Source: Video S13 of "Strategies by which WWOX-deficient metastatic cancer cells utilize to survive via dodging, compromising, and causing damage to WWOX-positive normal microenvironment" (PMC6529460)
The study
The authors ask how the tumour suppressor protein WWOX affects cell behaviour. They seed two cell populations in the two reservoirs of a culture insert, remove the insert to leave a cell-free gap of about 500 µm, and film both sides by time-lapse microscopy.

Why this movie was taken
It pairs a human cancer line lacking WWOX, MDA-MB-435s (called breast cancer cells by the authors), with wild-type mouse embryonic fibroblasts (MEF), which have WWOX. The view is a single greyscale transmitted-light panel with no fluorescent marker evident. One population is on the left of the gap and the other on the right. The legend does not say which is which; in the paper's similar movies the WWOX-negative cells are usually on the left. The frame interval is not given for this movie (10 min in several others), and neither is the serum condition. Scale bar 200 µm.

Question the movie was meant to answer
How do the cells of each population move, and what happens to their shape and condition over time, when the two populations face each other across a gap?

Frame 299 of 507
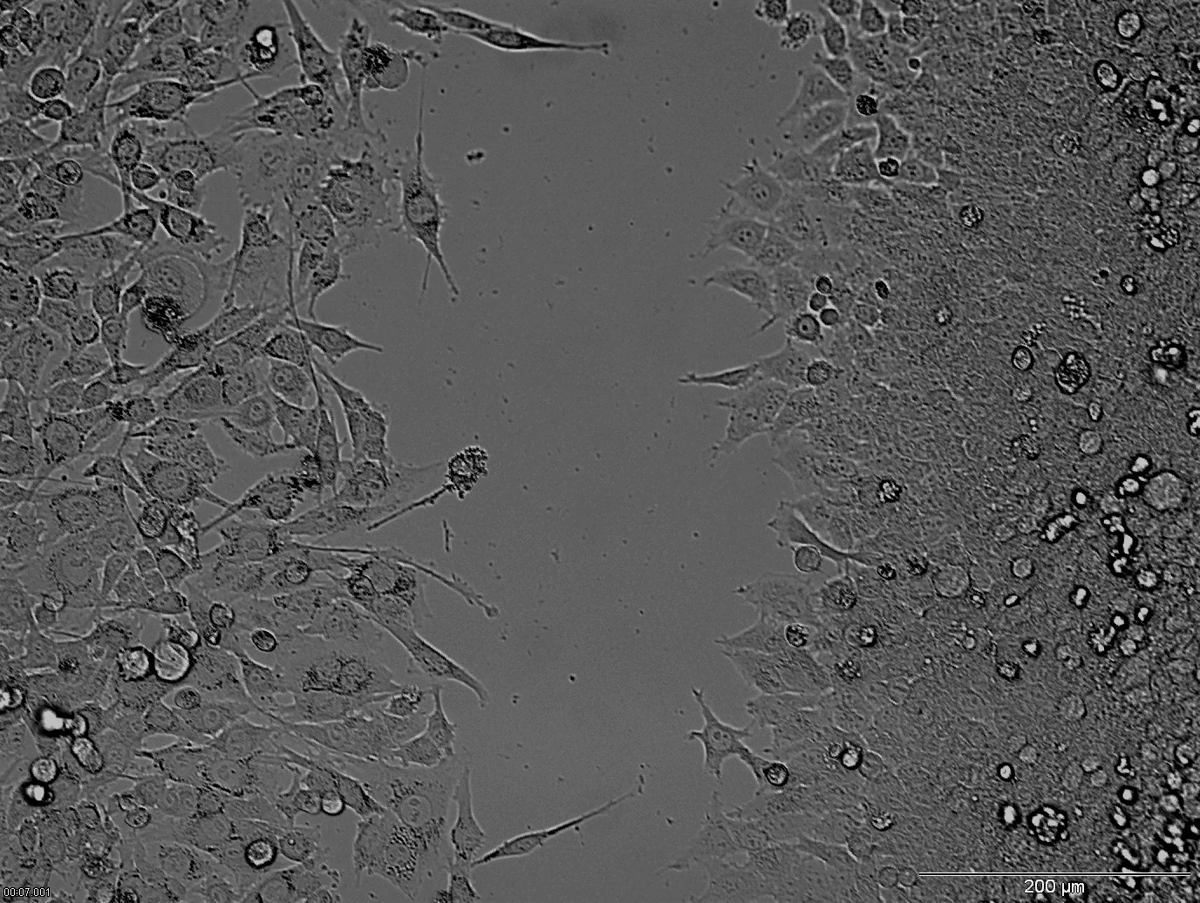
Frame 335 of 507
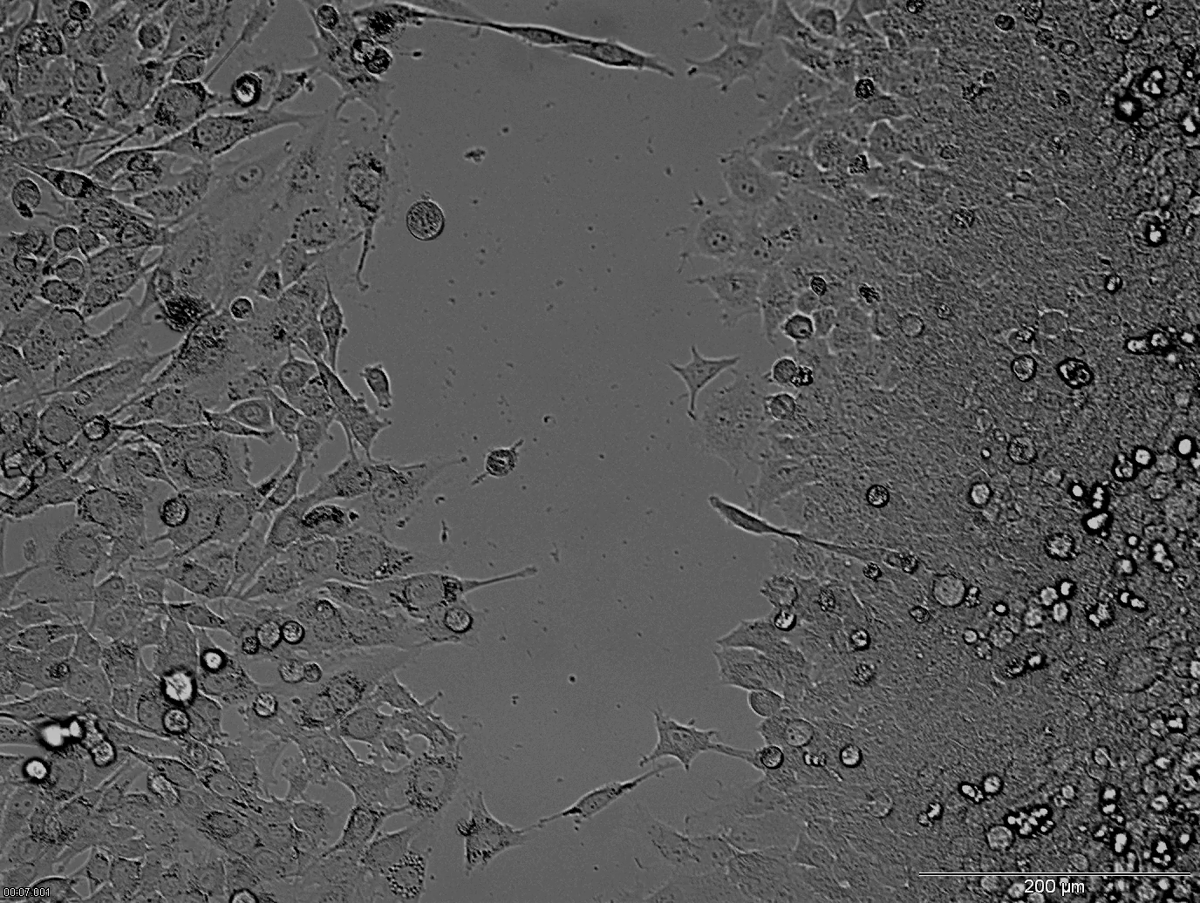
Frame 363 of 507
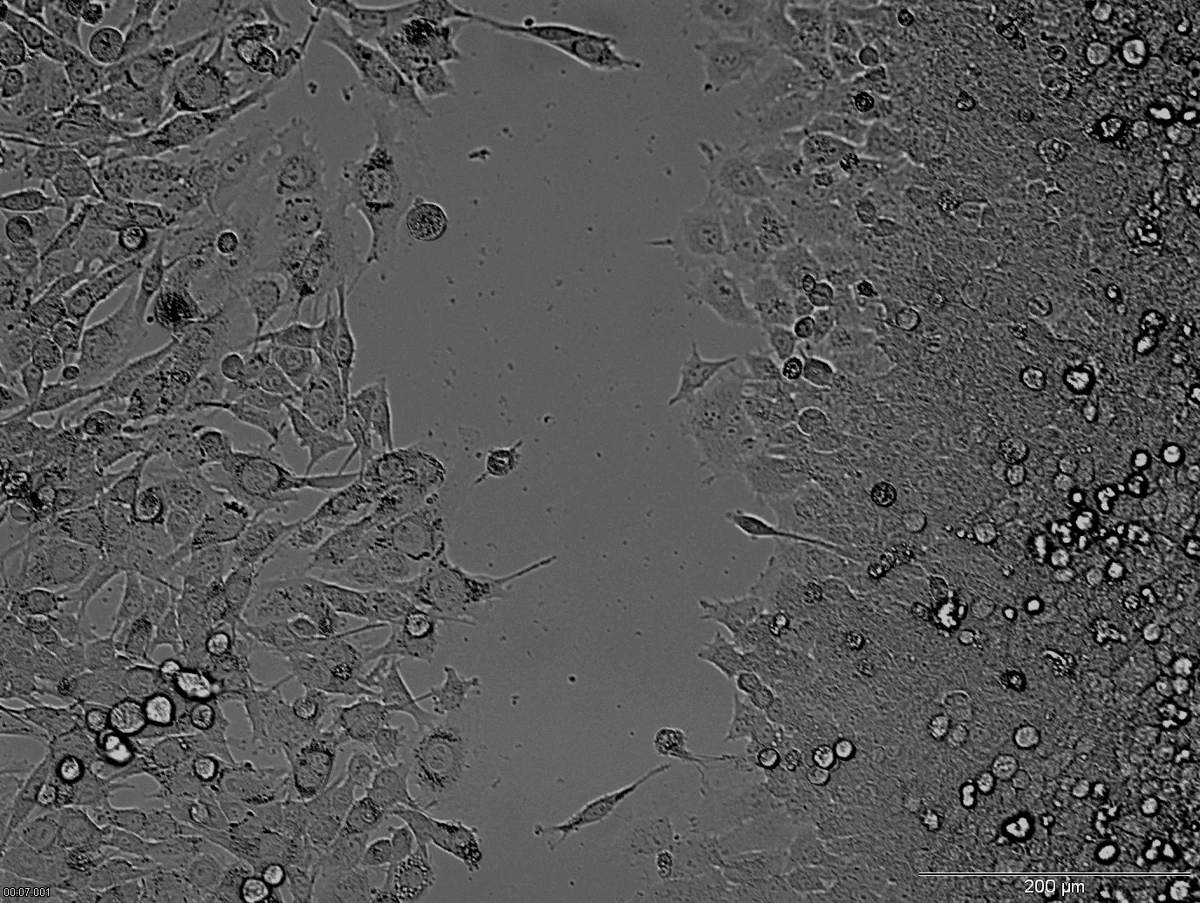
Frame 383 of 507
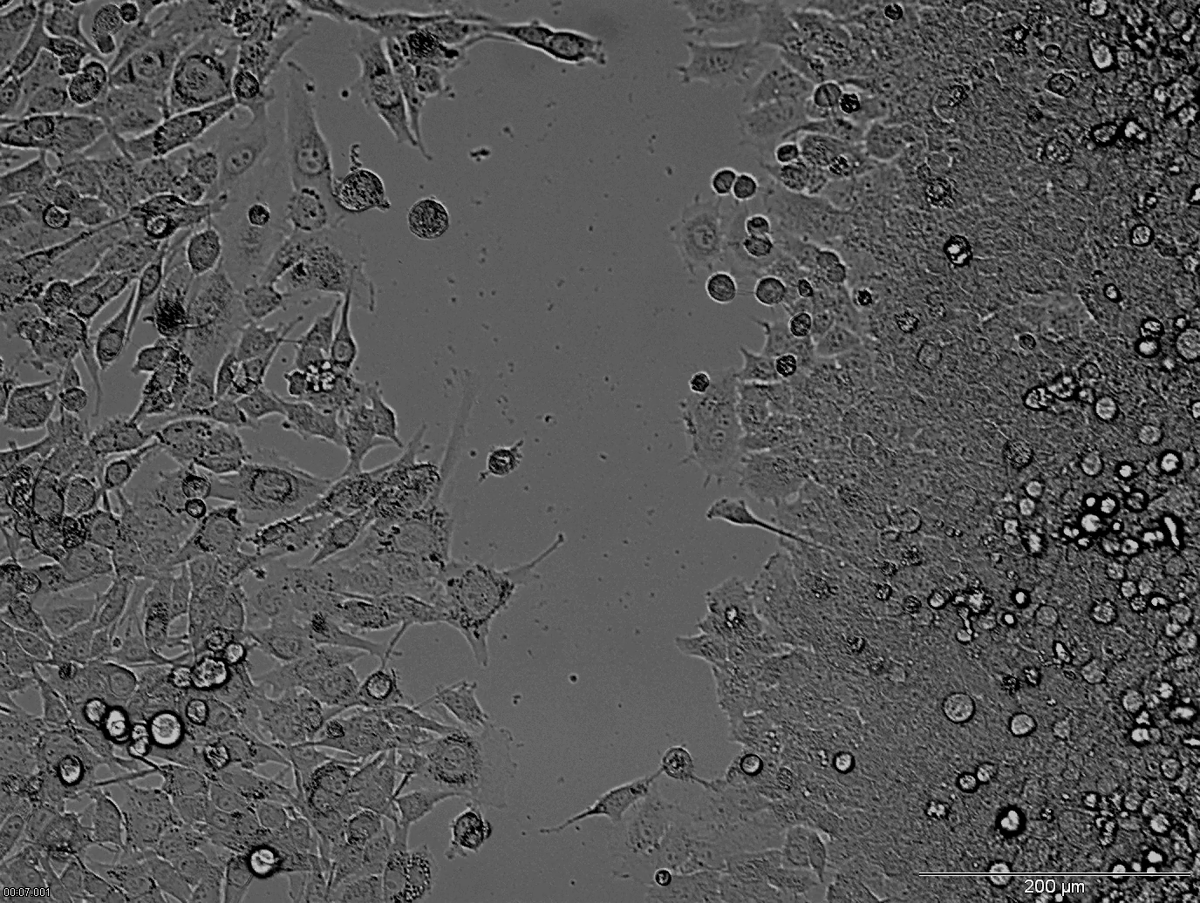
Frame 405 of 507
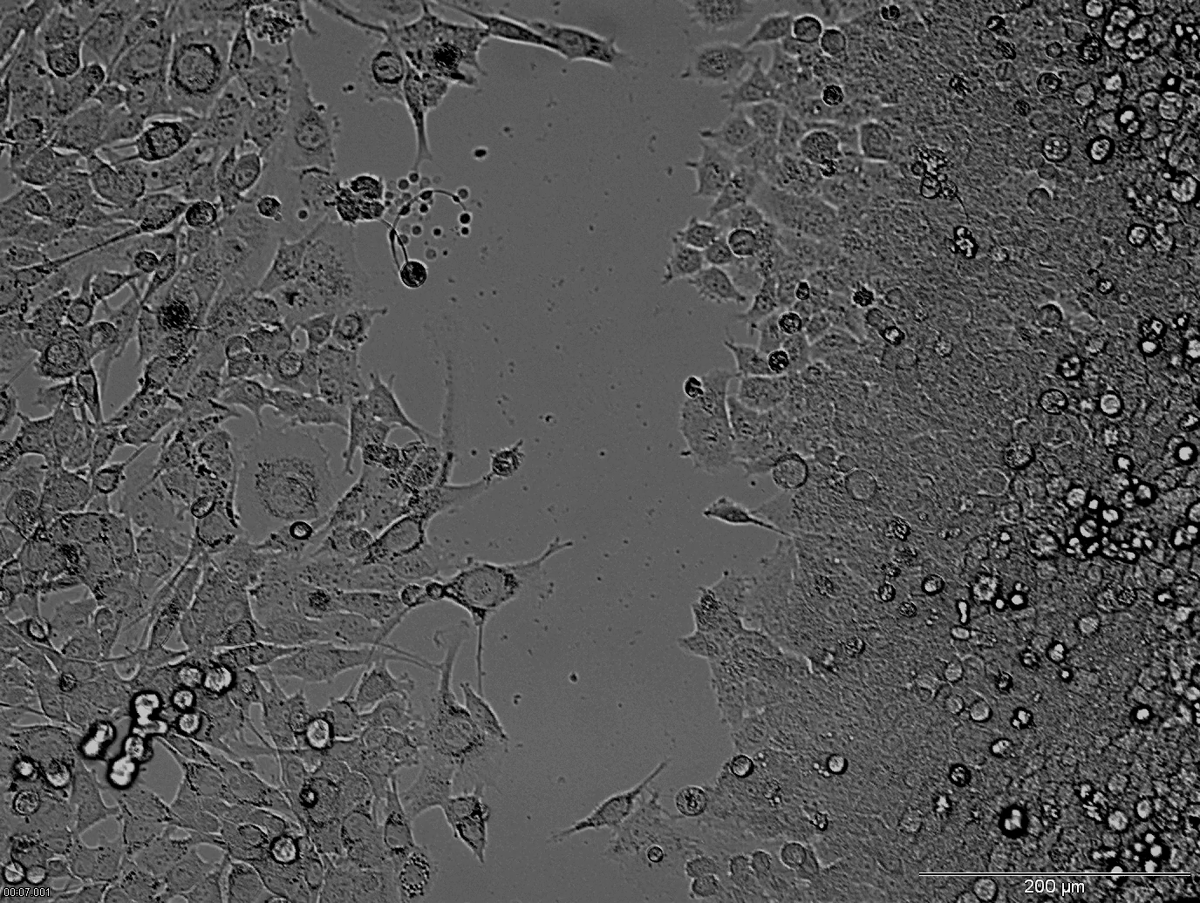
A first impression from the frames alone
A collapsed, dead-looking left cell may respread after about 165 frames. Frames: the long spindle collapses by 299. A small round body then stays at almost the same spot through 463. From 475-478 that spot holds a larger, dark, flattened cell with an irregular outline, still present at 507. My notes called this first death and later 'a small dark edge cell flattens again' without linking the two. Inference: if it is the same object, this is late recovery after apoptosis-like blebbing (anastasis-like) or reversible detachment. Established: some cells recover from early apoptosis. Alternatives: a neighbour crawled over or engulfed the body, or the corpse lysed and spread.

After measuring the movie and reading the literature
Dead cell stays dead; a neighbour overlaps it
One cancer cell that collapsed and blebbed did not spread out again: the larger flattened "cell" seen about 175 frames later is a living neighbour whose thin edge overlapped the still-round dead body and moved it.

The question was whether one cancer cell that appeared to die in the gap later recovered. It did not spread out again by the last frame. Whether it was dead in the biochemical sense cannot be tested, because the movie has no death or membrane marker.

The first half of the observation is right. A two-nucleus spindle is intact at frame 298 and blebbing at 299. By 303 it is a round body with beaded tails along faint retraction tracks, and by about 320 the tails have broken into beads. From 321 to 403 its texture is nearly identical from frame to frame (0.99) and its position fixed until a neighbour's process reaches it by 404. A second corpse in the gap, untouched by a cell for most of that time, stayed motionless for 94 frames.

The second half is a misreading. The neighbour's contact is followed by a 17-pixel shift to the left, with a tail bead left behind. From 464 a flat neighbour with its own nucleus sits beside the corpse. Their edges meet at 470-472, the corpse jumps about 13 pixels and later moves up about 40, while a nearby bead stays put. At 475-478, the frames the reader saw, the two overlap and resemble one larger cell. Yet a compact dark disc is visible in 44 of 44 frames from 464 to 507. A disc fit gives a radius of 12-15 pixels in 26 of 26 sampled frames from 325 to 506. At 500-507 the corpse lies above the flat cell, sharply bordered, with its tail. Real re-flattening is recognisable in this movie: one rounded, three-lobed cell spreads by 421-441.

Some measurements went the other way. A simple area mask rises from about 1,100 to 1,688 pixels at the end, where it takes in the rim and neighbour. The sector radius briefly reaches 16. Texture correlation falls to 0.66 during overlap, like the living neighbour's 0.67, so it cannot show inertness then. Tracking is weak from 497. That the neighbour pulls, or tries to engulf, is inference.

In S15, neither of two compact bodies respread; three other movies were only glanced at.

The paper says a few of these cancer cells died in this movie; no figure viewed shows it. Published anastasis follows removal of the stimulus, and retraction footprints are described. Nothing new remains: a corpse was jostled by a neighbour.

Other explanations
1. Late recovery (anastasis-like) with respreading. For: the spot looks larger and irregular at 475-478, and texture changes during overlap. Against: disc radius 12-15 px in 26/26, compact disc in 44/44, and a neighbour with its own nucleus accounts for the flat material. About 2%.
2. Complete engulfment. For: contact, tugging, overlap. Against: at 500-507 the corpse lies above the flat cell with a bright border and its tail in the gap. About 3%. A partial or failed attempt, about 30%, is compatible with the best explanation and untested.
3. Lysis and spreading. Against: size and dark texture retained. Under 1%.
4. Drift, focus or splice. Against: stable bead and no duplicate or outlier frames. Focus change may add to the late bright rim. Under 1% as the whole explanation.

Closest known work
- PMC6529460 (source; opened). Same: some MDA-MB-435S cells die in S13. Differs: nothing found on the corpse's later fate.
- PMC6170572 (anastasis review; opened), nearest to the proposed idea. Same: blebbing and fragmentation. Differs: the examples recover after the death stimulus is washed out and regain normal form; this body does not.
- PMC12528690 (footprint of death; opened), nearest to what is seen at collapse. Same: membrane tracks left by a retracting apoptotic cell turn into beads, as at 301-332. Differs: labelled and quantified there.
- PMC3312890, PMC5712531 (abstracts only): corpse engulfment by non-professional phagocytes. Differs: complete uptake not seen here.
- PMC5655817, PMC12610564 (abstracts only): anastasis background.
Left as new: nothing.

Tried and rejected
- Simple area mask for corpse size: late values include the rim and the neighbour. Replaced by sector radius and disc fit.
- Texture correlation as a life/death test: not decisive during overlap. The rounded-cell comparison (0.45) is unreliable because that track was weak and lost by 383.
- Neighbour nucleus tracking for co-movement: scores about 0.7, lost by 500, not used as proof.
- Side observation not pursued: a cell stays round from about 313 to 393 then bursts into blebs, and its neighbour forms three lobes and re-flattens. Possibly mitotic arrest; not the assigned claim.

